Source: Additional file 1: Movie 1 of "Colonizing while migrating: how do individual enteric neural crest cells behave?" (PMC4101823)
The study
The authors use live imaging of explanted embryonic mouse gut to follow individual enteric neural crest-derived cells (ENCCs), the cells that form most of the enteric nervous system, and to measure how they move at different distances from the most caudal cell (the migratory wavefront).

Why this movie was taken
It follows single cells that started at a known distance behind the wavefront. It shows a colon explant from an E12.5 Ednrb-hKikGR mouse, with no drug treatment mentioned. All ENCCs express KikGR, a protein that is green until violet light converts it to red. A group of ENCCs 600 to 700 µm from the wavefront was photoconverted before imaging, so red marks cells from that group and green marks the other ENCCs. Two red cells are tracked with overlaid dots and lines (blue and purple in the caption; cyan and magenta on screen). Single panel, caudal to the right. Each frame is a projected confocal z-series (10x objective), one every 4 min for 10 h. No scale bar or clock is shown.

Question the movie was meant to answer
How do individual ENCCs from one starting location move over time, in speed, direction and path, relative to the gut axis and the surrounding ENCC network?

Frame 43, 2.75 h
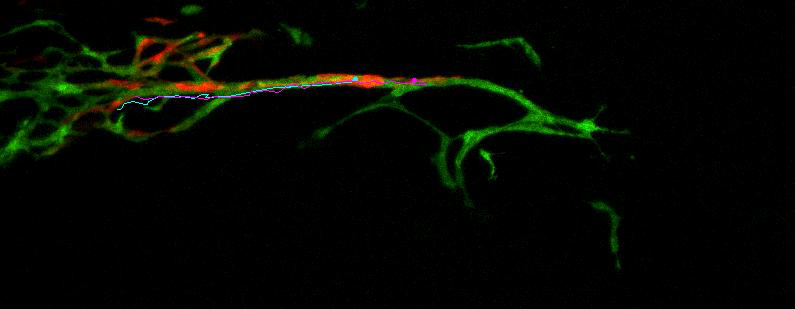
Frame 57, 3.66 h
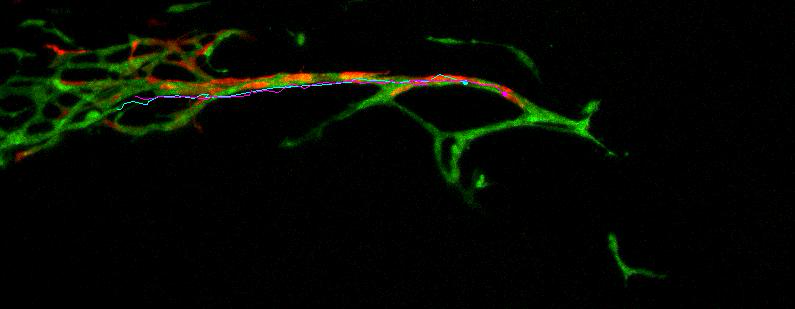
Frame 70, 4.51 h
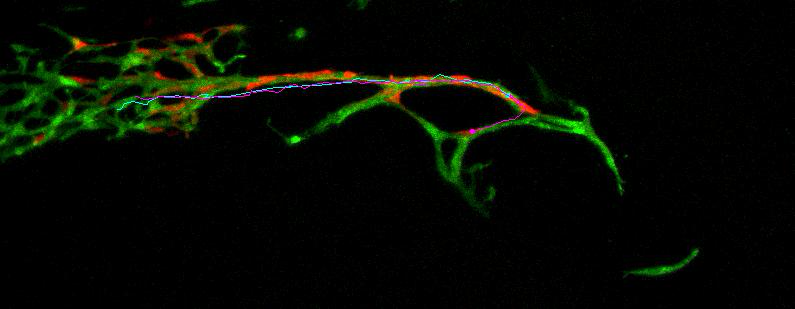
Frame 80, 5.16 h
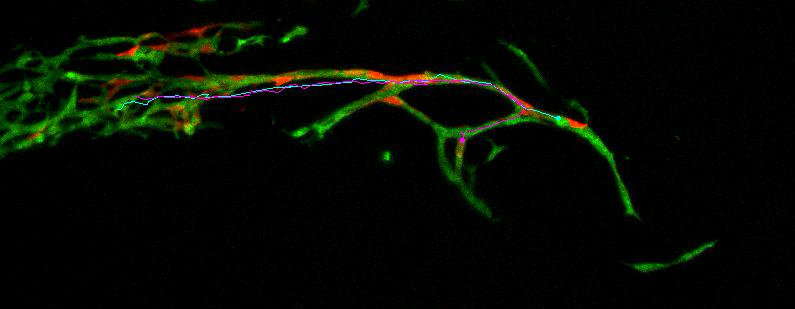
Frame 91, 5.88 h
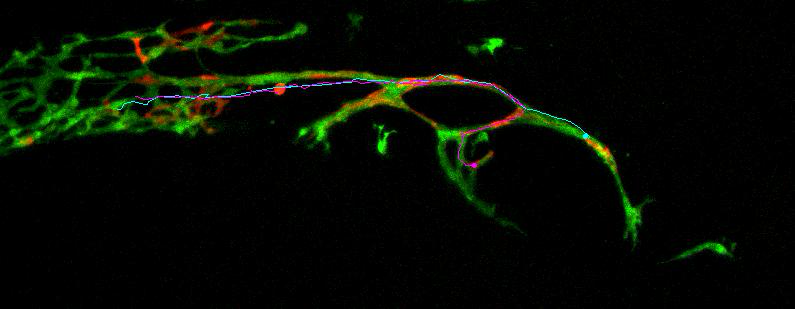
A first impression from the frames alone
The leading tip later turns onto the ground the solitary ENCC had crossed earlier, then joins that cell. Seen: the isolated caudal cell stretches and moves across the gut at about 2.2-3.7 h, then turns and moves caudally. The leading tip first points along the gut axis. From about 4.0 h it bends sharply across the gut, and at about 5.4-6.5 h it occupies roughly the band where the lone cell had lain two to three hours before. It meets that cell by about 6.86 h. Inference: the lone cell may have acted as a pathfinder, leaving matrix, altered mesenchyme or a filament too thin to see. Alternatively both followed the same unlabelled structure, such as a vessel, tissue boundary or cue field. Existing notes describe the turn and the junction as separate events, not as a repeated path with a delay.

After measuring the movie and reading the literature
Chain tip crosses same band as lone cell
In one gut explant, the front of a chain of migrating nerve-precursor cells turned across the gut in the same band a lone cell had crossed about three hours earlier, but it ran about 17 µm to one side and overlapped the lone cell's footprint no more than slightly moved paths did.

Tests that would decide the cause, removing the lone cell or staining for residue, matrix, vessels and nerves, cannot be run on this movie, and the test that could be run came out against retracing. What follows concerns one chain tip and one lone cell.

As the gut's nervous system forms, chains of crest-derived cells advance tailward and single cells sometimes break free. The first reader saw a chain tip turn onto ground a lone cell had crossed, and suggested a pathfinder.

The sequence is real. The lone cell crosses the gut during frames 1-61, then turns tailward. The tip carries several competing protrusions; one wins, swings from about 40° to nearly transverse around frame 60, and travels about 110 px, roughly 130 µm. It joins the lone cell between frames 103 and 109.

The ground is not demonstrably the same. About a fifth of the tip's new area overlaps the earlier footprint. Across twelve analysis settings, 2-3 of 18 rotated paths and 3 of 12 shifted paths overlap at least as much. The axes lie a median 14 px apart and cross obliquely. Large rotations and caudal shifts do lose the overlap, so band and direction agree. Both also started near each other, so some agreement is expected.

A further detail was seen. At frames 21-25 a bright speck separates from the lone cell's trailing end and then stays nearly still. The winning filament comes within 13 px and turns beside it. Cultured crest cells do leave retraction fibres and migrasomes, but this speck's identity and any effect are untested. A second cell-and-branch pair in this explant looks similar, without a null.

In Movie 3, the only other testable movie, the network did not follow departing solitary cells within five hours (0 of 1). Cells near the wavefront migrate at a mean angle of about 75°, solitary paths fit a random walk and most encounters are adhesive. These known behaviours suffice. Attraction to the living cell is weaker, since the tip does not aim at it when it turns.

Figs 2 and 5 show these two explants but compare no such paths. Trail-laying by leader crest cells is an established idea in the head. I judge the event partly confirmed, the pathfinder reading undecided and unlikely, and interest low.

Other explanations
1) Pathfinder trail (matrix, thin fibre or residue), about 10%. FOR: same band about 3.3 h later in 1 of 1 event; speck at the turn; the dim-cell case. AGAINST: overlap not beyond chance, median 14 px miss and oblique crossing, no visible filament, 0 of 1 other movies.
2) Attraction toward the living lone cell, about 10%. FOR: they end in contact. AGAINST: at f60 the cell is about 100 px away and moving caudally while the tip goes almost straight across. No gradient or fine protrusion could be measured.
3) A common specific line such as a vessel or neurite, about 10%. AGAINST: tracks do not coincide; vessels are not needed for colonisation; no neurites were seen advancing ahead of ENCCs in untreated explants, although they did so transiently in some BQ-788 explants. Neither was stained in this movie.
4) Drift or projection artefact causing the turn, under 3%: the speck drifts a few px while the tip moves over 100 px. Depth is lost in the projection, so shared pixels may not be shared tissue.

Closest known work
Nearest: PMC4101823 (opened; source). Same movie; solitary random walk, high angles near the wavefront, adhesive joining. Left as new: only the measured path comparison for this one event and the note of a shed speck near the turn.
PMC10198726 (opened at passages): leader cranial crest cells remodel fibronectin into a scaffold for trailing cells; the general trail idea, in another region and largely modelled.
PMC9270958 (opened at passages): cultured chick cranial crest cells leave retraction fibres and migrasomes of 0.3-2 µm that neighbours take up; resembles the speck, but marked and in a dish, with no route-following in the passages read.
PMC4096386 (opened at passages; commentary): random walk, and neurites following a path laid by ENCCs.
PMC3928993 (opened at passages): vessels not required for colonisation.
PMC3367809 (not opened; abstract seen): model of follow-the-leader chains.

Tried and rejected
Exact retracing: not supported by overlap, axis distance, or the threshold, width, rotation and shift checks. These nulls move one path within one explant; they are not independent events. Drift as cause of the turn: rejected. Second retrace in this explant: a dim, out-of-focus cell drifted from (526,218) f1 to (474,204) f41, and the network reached its old positions in roughly reverse order (f42, 61, 77, 99, 111). This counts in favour of retracing, but has no null and the branch's line of growth explains it, so I did not count it as a repeat. Movie 3: the first threshold did not join the network consistently; judgement rests on a check and enlarged frames. Not run: a chance estimate for the speck lying at the turn. Literature searches found nothing closer, but older closed papers cannot be ruled out.

